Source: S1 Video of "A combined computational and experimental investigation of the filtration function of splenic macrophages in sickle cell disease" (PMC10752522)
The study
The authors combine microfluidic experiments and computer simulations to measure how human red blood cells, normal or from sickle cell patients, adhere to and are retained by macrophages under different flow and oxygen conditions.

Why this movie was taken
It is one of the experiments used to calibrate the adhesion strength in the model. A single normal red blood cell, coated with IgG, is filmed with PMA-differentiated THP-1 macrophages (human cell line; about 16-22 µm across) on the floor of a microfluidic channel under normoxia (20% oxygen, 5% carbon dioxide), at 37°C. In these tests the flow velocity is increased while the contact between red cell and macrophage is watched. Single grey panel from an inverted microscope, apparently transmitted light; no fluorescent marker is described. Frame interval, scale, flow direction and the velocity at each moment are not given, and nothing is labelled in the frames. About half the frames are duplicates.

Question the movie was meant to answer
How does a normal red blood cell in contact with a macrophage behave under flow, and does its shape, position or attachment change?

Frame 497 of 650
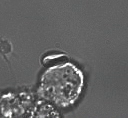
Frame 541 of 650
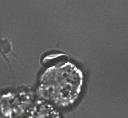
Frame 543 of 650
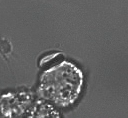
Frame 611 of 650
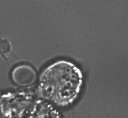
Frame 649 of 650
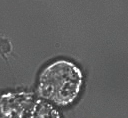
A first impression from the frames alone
The inward pocket has the wrong sign for a pulled membrane. In frames 556-593 the macrophage rim under the red cell is concave, bowed into the macrophage, with a second faint line running parallel between rim and red cell. By frame 611 the rim is smoothly convex. Drag that pulls a bonded cell away should tent the host membrane outward, as the corner at frames 333-541 did. An inward pocket therefore needs another cause: the disc pressing into the host, a shallow phagocytic cup or thin lamella (the second line), or the overlapping red cell acting as a lens that displaces the image of the rim. If it is optical, the two-frame 'recoil' at 603-605 is simply the lens leaving. This weakens my summary, which read the pocket as elastic pulling and recoil. The corner remains better evidence of mechanical coupling.

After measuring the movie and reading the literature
Apparent pocket is the red cell's own outline
The dent that one macrophage seems to form under one clinging red blood cell is most likely the red cell's own bright edge seen across the macrophage's margin, while the macrophage's real edge probably stays rounded and shows as a faint second line.

Two limits come first. The movie has one plane, so which cell lies on top is unknown, and the passing cells are too blurred to serve as a non-adherent control. Everything below concerns one red cell, one macrophage and one release, with one similar red cell in S5.

Late in the movie a red cell that had been edge-on turns its broad face to the viewer and hangs on the macrophage's shoulder. Beneath it the margin seems to bow inward, with a fainter line between it and the red cell. When the red cell leaves, the margin is round. The first reader argued that drag should pull the host membrane outward and offered a dent, a cup or an optical effect.

The appearance is real in the pixels: the concave line lies about 4 px inside the later rim. An ellipse fitted only to the red cell's free outline and extended under the overlap follows the concave line, mostly within about half a pixel in the averaged image, though the extrapolation is loose (95% range 0.08-2.18 px). The faint line and the dark halo lie near the released margin. The simplest reading exchanges the labels: the 'pocket' is the red cell's far edge, and the faint line is the real margin, dimmed. Brightness supports this over part of the arc but not near the junction, where the line is dimmer than predicted.

At release the line moves outward with the red cell, keeping 0.3-0.8 px from the predicted edge in all three frames tested. A close-fitting cup would do the same, so the granules matter. A synthetic recoil reaching 5 px would move the nearest patch by about half a pixel; the real shift is at most 0.08 px through 607. A dent confined to about 3 px would be missed. One patch moved outward by 0.2-0.4 px, but it includes the end of the line; patches clear of it drifted slightly the other way.

In S5, a dimmed margin continues across one red cell at the height of the margin on either side, while the cell's outline closes much deeper. In S3 and at this movie's start, overlap is slight and no pocket is seen. From frame 521 the corner that the first reader preferred as mechanical evidence does not lie outside the released contour; earlier frames were not tested.

All seven figures and five supplements were opened, and none shows this contact rim. True cups around IgG-coated red cells are known, and the nearest flow-chip study describes engulfment. The first reader's optical option was right in kind: a superposed edge is better supported than a lens-shifted rim. This is probably an imaging artefact; a membrane dye with z-stacks would settle it.

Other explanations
1. Red cell as a lens displacing the image of the rim (about 4% as the main cause). FOR: red cells refract; the faint line is weaker than predicted at 35-45 deg. AGAINST: a line remains near the true rim and the concave line matches the red-cell outline. A minor lens contribution is not excluded; no optical simulation was run beyond a multiplicative composite.
2. Real conformal dent or shallow phagocytic cup, with a thin lamella as the faint line (about 8%). FOR: a cup would also copy and follow the red-cell outline, so the outline match alone cannot exclude it; the target is IgG-coated; a dent confined to about 3 px would escape the granule test. AGAINST: faint line and halo are near the released contour, the rim is convex by 607, and nearby patches do not recoil.
3. Elastic pulling and recoil of the rim (<1%). AGAINST: wrong sign, and no deeper movement. FOR: only one patch moved outward, 0.2-0.4 px, and it contains the end of the line.
4. Compression, repeated frames or drift (<1%). AGAINST: the pocket lasts about 50 file frames and distant granules are still.

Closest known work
Nearest opened: PMC9963977 (passages read). Same: red cells on THP-1 macrophages in a flow chip. Differs: it describes attachment, a semi-conical synapse, then a true phagocytic cup and engulfment, not a detaching cell overlapping a margin.
PMC7948798 (passages read): 3D confocal Fc-receptor cups around IgG-coated human red cells, formed in 2-3 min. It shows a real cup with depth resolved.
PMC10752522 (source, passages read): same movie, used for a detachment velocity.
PMC10312537 (its preprint; listed in a check, not opened).
Searches on red-cell lenses and brightfield rim artefacts gave no matching report. That overlapping transparent cells both show their edges in transmitted light is established knowledge. Left as new: nothing biological, only a caution for reading this movie.

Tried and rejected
Circle fit to the free arc: residuals to 2.15 px, replaced by an ellipse. Single-frame ellipse fits at 551, 603 and 607 failed, so a fixed-shape ellipse was moved and rotated. Passing cells at 185-189 as a non-adherent control: unusable. Composite correlation 0.73 against 0.72 for the red cell alone: does not show that the bare rim is present; peak positions carry that point. First granule test had no positive control; repeated with synthetic recoil, and a patch contaminated by the line's end was replaced.
Corner at 333-541, tested only in the 521-541 mean: at 290-314 deg the rim is at or inside the released contour (19.7 v 20.5, 21.0 v 21.0, 20.1 v 20.9, 20.1 v 20.6 px), and the junction slides from about 290 deg to 242 deg with the red cell. From 521 it is not clear evidence of tenting; 333-520 was not tested.

